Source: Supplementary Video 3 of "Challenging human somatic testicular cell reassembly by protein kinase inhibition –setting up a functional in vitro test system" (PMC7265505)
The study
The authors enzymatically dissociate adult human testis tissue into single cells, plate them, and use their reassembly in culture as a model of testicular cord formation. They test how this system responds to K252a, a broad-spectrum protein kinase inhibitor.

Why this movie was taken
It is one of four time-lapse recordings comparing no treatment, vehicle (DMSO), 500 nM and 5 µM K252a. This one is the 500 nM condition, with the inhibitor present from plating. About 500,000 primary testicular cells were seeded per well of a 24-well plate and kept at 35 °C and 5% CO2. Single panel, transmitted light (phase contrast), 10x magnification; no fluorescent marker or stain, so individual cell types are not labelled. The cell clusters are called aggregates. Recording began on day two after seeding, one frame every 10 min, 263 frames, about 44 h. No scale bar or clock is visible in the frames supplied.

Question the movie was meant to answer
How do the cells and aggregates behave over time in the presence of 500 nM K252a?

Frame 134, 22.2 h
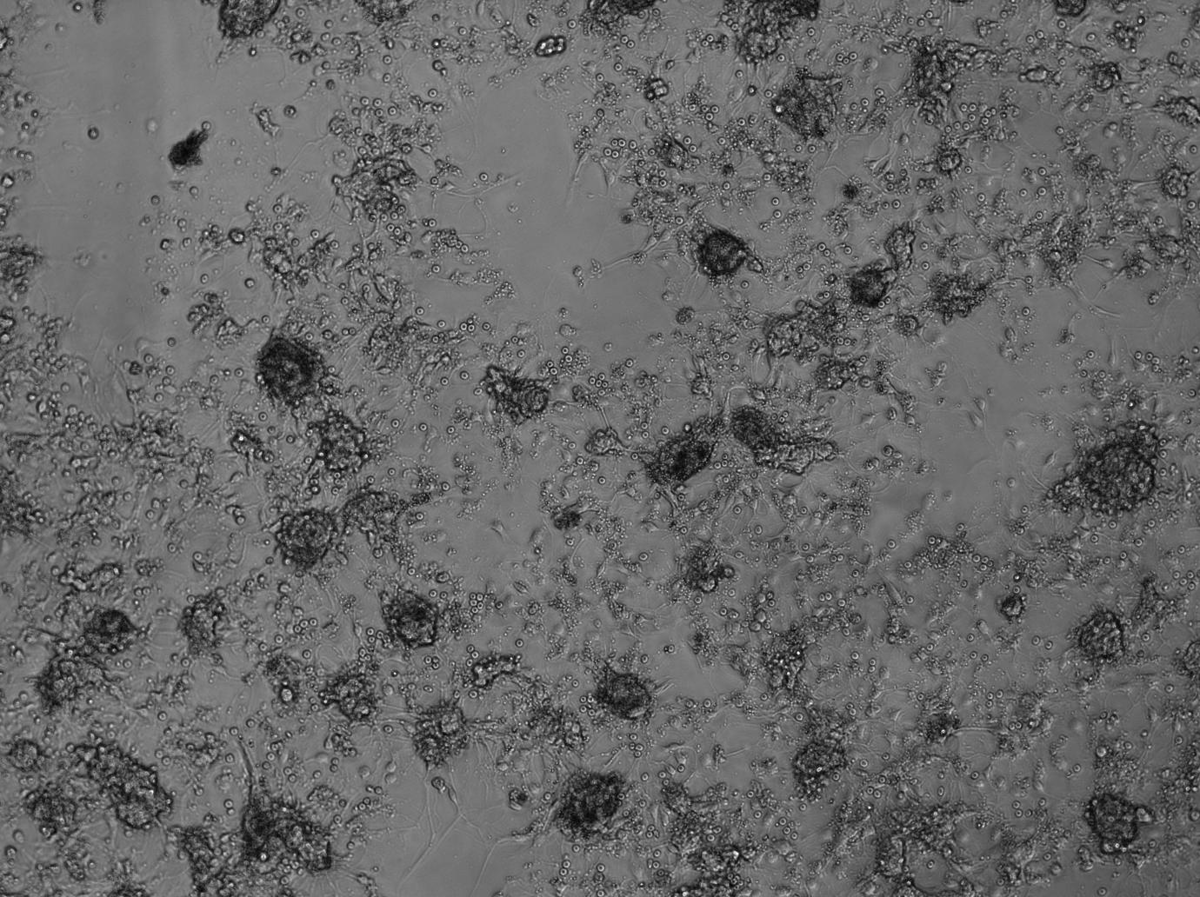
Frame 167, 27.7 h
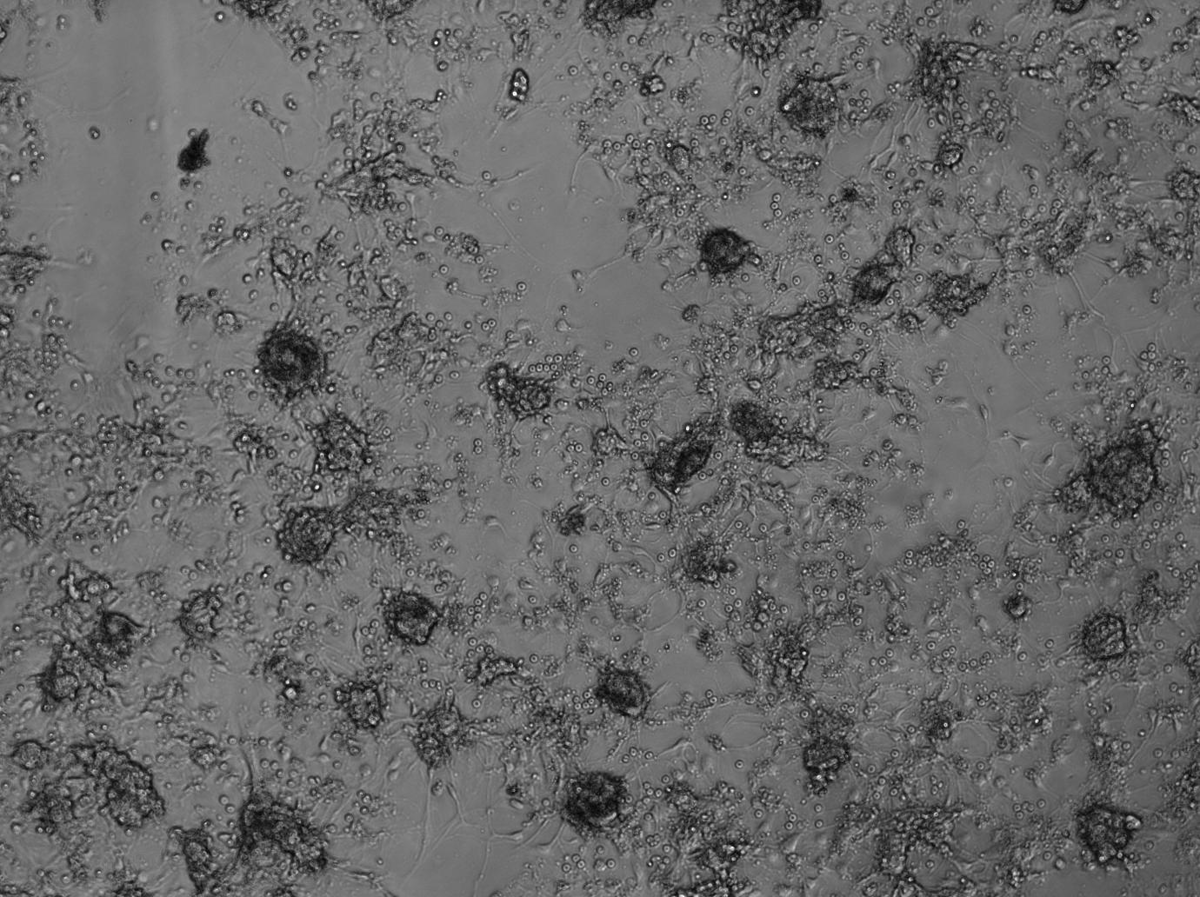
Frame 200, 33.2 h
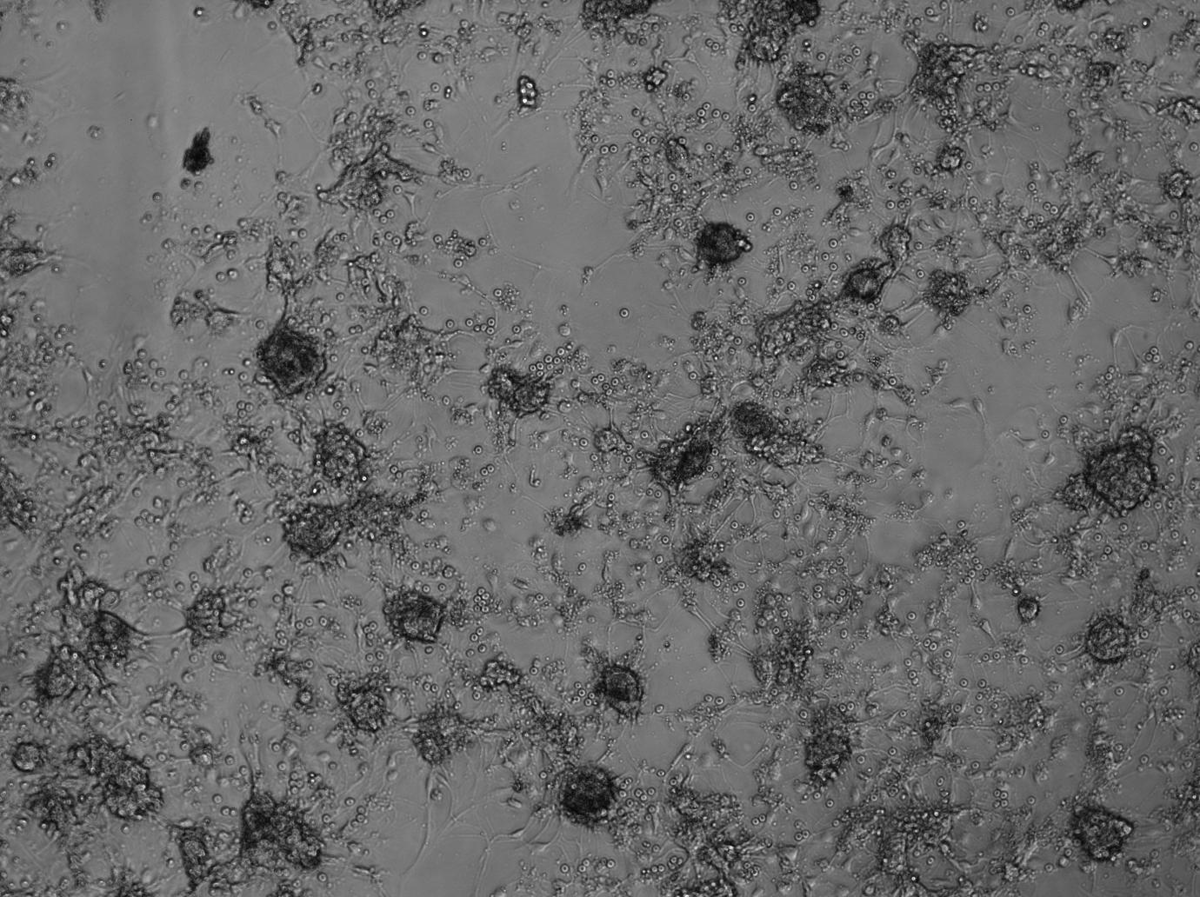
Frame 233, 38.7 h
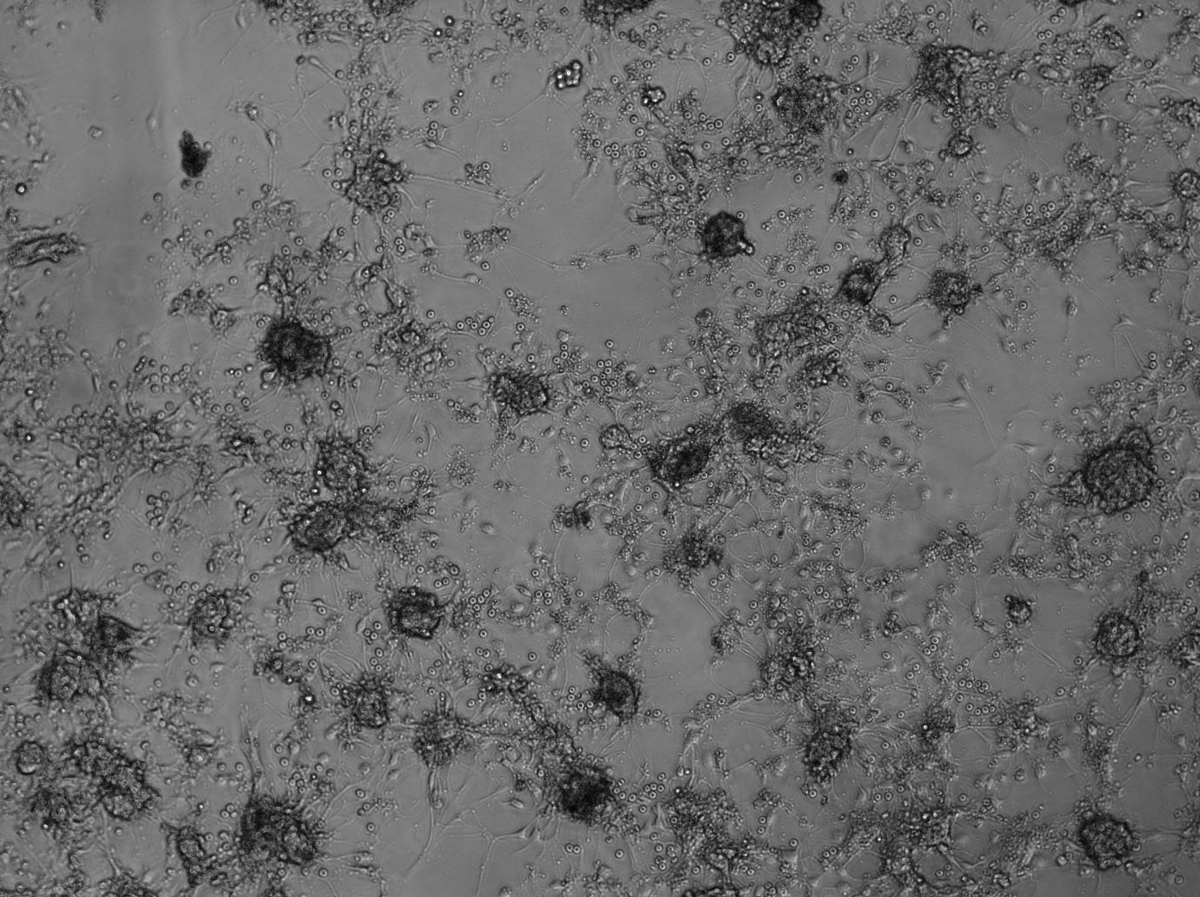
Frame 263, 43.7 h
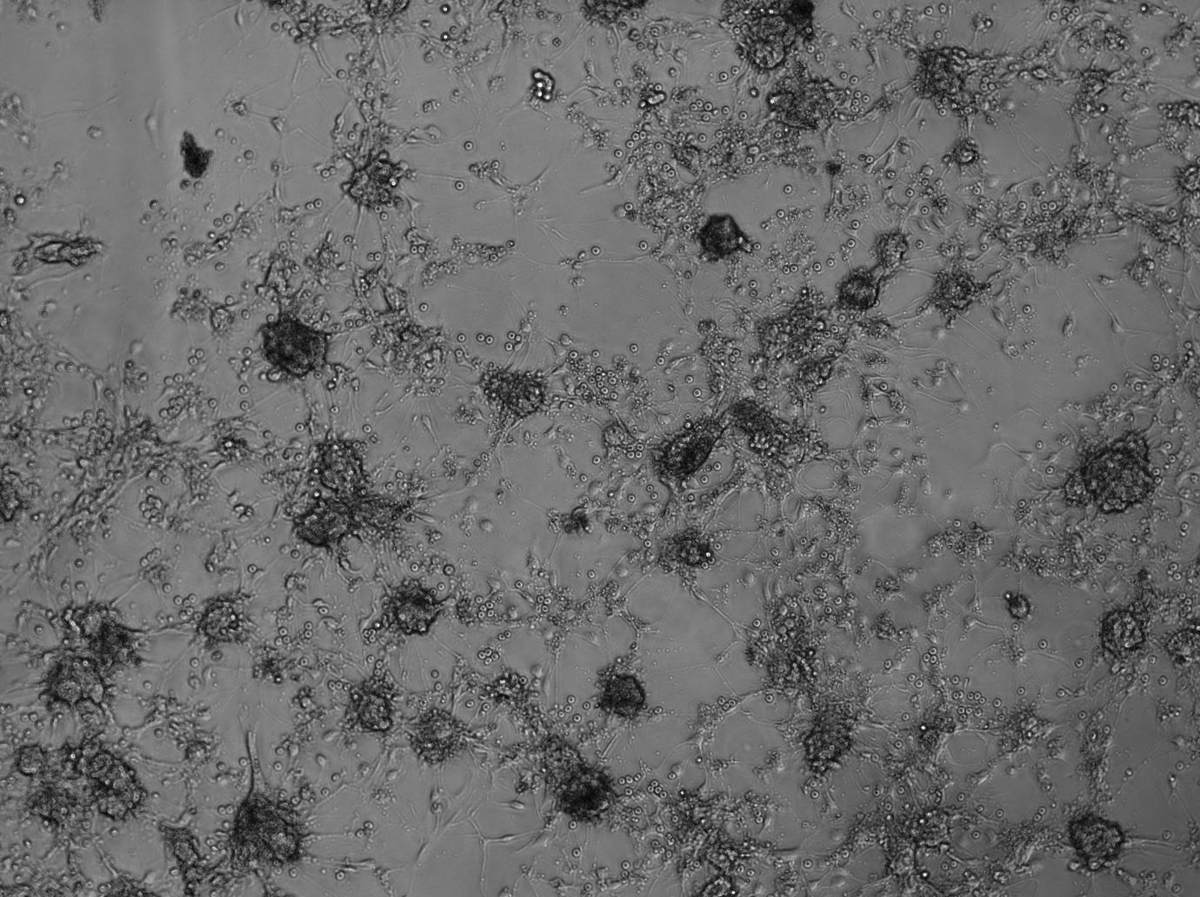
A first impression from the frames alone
Neighbouring aggregates join into a three-lobed mass although the authors report no coalescence at this dose. Frames: the lower aggregate and its loose neighbour become nearly continuous by about 28 h. The upper aggregate then descends, touches at about 37 h and closes most of the waist by 43.7 h. Background to the finding: my summary records the authors' legend as saying no aggregates coalesce in 500 nM K252a. Inference: the inhibitor may limit the range or probability of joining without removing the joining machinery. Contact seen in transmitted light could still be overlap without a shared interior.

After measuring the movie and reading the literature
Testis cell clumps still join under inhibitor
In one culture treated with a dose of kinase inhibitor whose movie caption says clumps do not merge, three neighbouring clumps of human testis cells draw together and stay in contact as one three-lobed body, although the lobes keep visible outlines and whether their insides merge was not tested.

What cannot be settled comes first. There is one unlabelled transmitted-light movie per dose, so shared interior, cell type, cause and replicate frequency were not tested.

Dissociated human testis cells gather into aggregates that normally draw together into cord-like bodies. The caption of this 500 nM K252a movie says no coalescence takes place. The first reader pointed to three aggregates that seem to join.

The joining contact is real. Upper and lower aggregates stay 105-112 px apart for 22 h, then close to 64 px; the loose third one closes on the lower from 68 to 47 px over the same period. Both sides move. It is not drift: the field shifts about 4 px and the big aggregate above moves away. In silhouette the lower and loose bodies are continuous by 22 h and the upper is attached from about 33 h, slightly earlier than first reported.

At this dose 5 of 9 hand-chosen pairs end joined, which is 3 separate events because the trio supplies three pairs. One of 9 touches on and off, and 3 of 9 never join. One pair starting 16 px apart moved away, so closeness is not enough. The right-hand pair is bridged with little approach. An automatic scan found no pair closing by more than 25 px at 500 nM and missed the trio.

Other doses give limited comparison. None of four 5 µM pairs newly joined, and one lost contact; aggregates there hardly moved, though viability looks somewhat lower at that dose. In vehicle, 1 of 4 pairs newly joined and two were joined already. Movement in vehicle was no greater than at 500 nM. These movies therefore do not measure how much 500 nM reduces joining.

Whether this is coalescence depends on the word. At the last frame each lobe keeps an outline and a notch remains. Adhesion, with possible partial joining, is what is seen. Two members were already loosely touching early on, so compaction of a loose cluster is a serious rival.

The best-supported reading is incomplete inhibition. The paper's main text says the dose 'interfered with' coalescence, its plots keep some large aggregates at 500 nM, and its day-14 image shows linked aggregates. The caption is stricter than the movie.

The behaviour is known. Mouse testis re-aggregates are pulled together by cell bridges and rarely fuse under an ALK5 inhibitor; rat clusters are joined by contraction. What remains new is a correction to one caption. Sections through such junctions, and pair scoring by starting gap across wells, would test more.

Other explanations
1. Firm contact or partial overlap without a shared interior. For: lobe outlines persist. Against static overlap: centres converge. About 50% as a description of the end state, and compatible with the best explanation.
2. Compaction of a cluster that was loosely connected from the start. For: upper-loose touching in 62-75% of early samples; lower-loose and upper-lower gaps only 11-13 px. Against: upper-lower has no contact in the first half. About 30%, overlapping with the best explanation.
3. Chance wandering into contact. For: aggregates move about 16 px on average; 2 of 11 scanned pairs opened by over 25 px. Against: three bodies converge together for 20 h and stay. About 12%.
4. Drug activity waning. For: upper-lower approach begins after 22 h. Against: lower-loose and lower-left pairs touch from about 11 h; paper's wash-out at 500 nM does not restore large aggregates. Not tested; about 10%.
5. Drift, focus or splice artefact: under 2%.

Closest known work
PMC5708723 (opened, passages) is nearest: neonatal mouse testis re-aggregates approach and fuse, pulled by bridges of elongated cells; with an ALK5 inhibitor they 'barely moved, and rarely fused'. Same: approach, bridging, joining; incomplete block. Differs: mouse, other inhibitor, labelled Sertoli cells, tight final fusion.
PMC7265505 (source, opened): same movie; reports interference, and its legend denies coalescence.
PMC3610873 (opened, passages): rat testis clusters connected and drawn into cords by contraction; no inhibitor in those passages.
PMC11285874: listed by search, not opened.
What is left as new: only that joining contact occurs in this 500 nM K252a movie, contrary to its legend.

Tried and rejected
Texture dip between centres: fails because loose cells fill the gap. Automatic scan: over-25-px closings in 0 of 11 pairs at 500 nM, 0 of 7 vehicle, 0 of 20 at 5 µM, 4 of 4 untreated; it missed the trio and does not separate 500 nM from vehicle or 5 µM. Range-limited joining: weakened, since big-upper started within 16 px and moved apart. My earlier statement that three of four 5 µM pairs stay apart stands, but the fourth began in contact and lost it, so the count of new joins is 0 of 4. A check gave no output and was rerun; vehicle pairs missing from a check were rerun. Pairs were chosen by eye, so no rate is claimed.

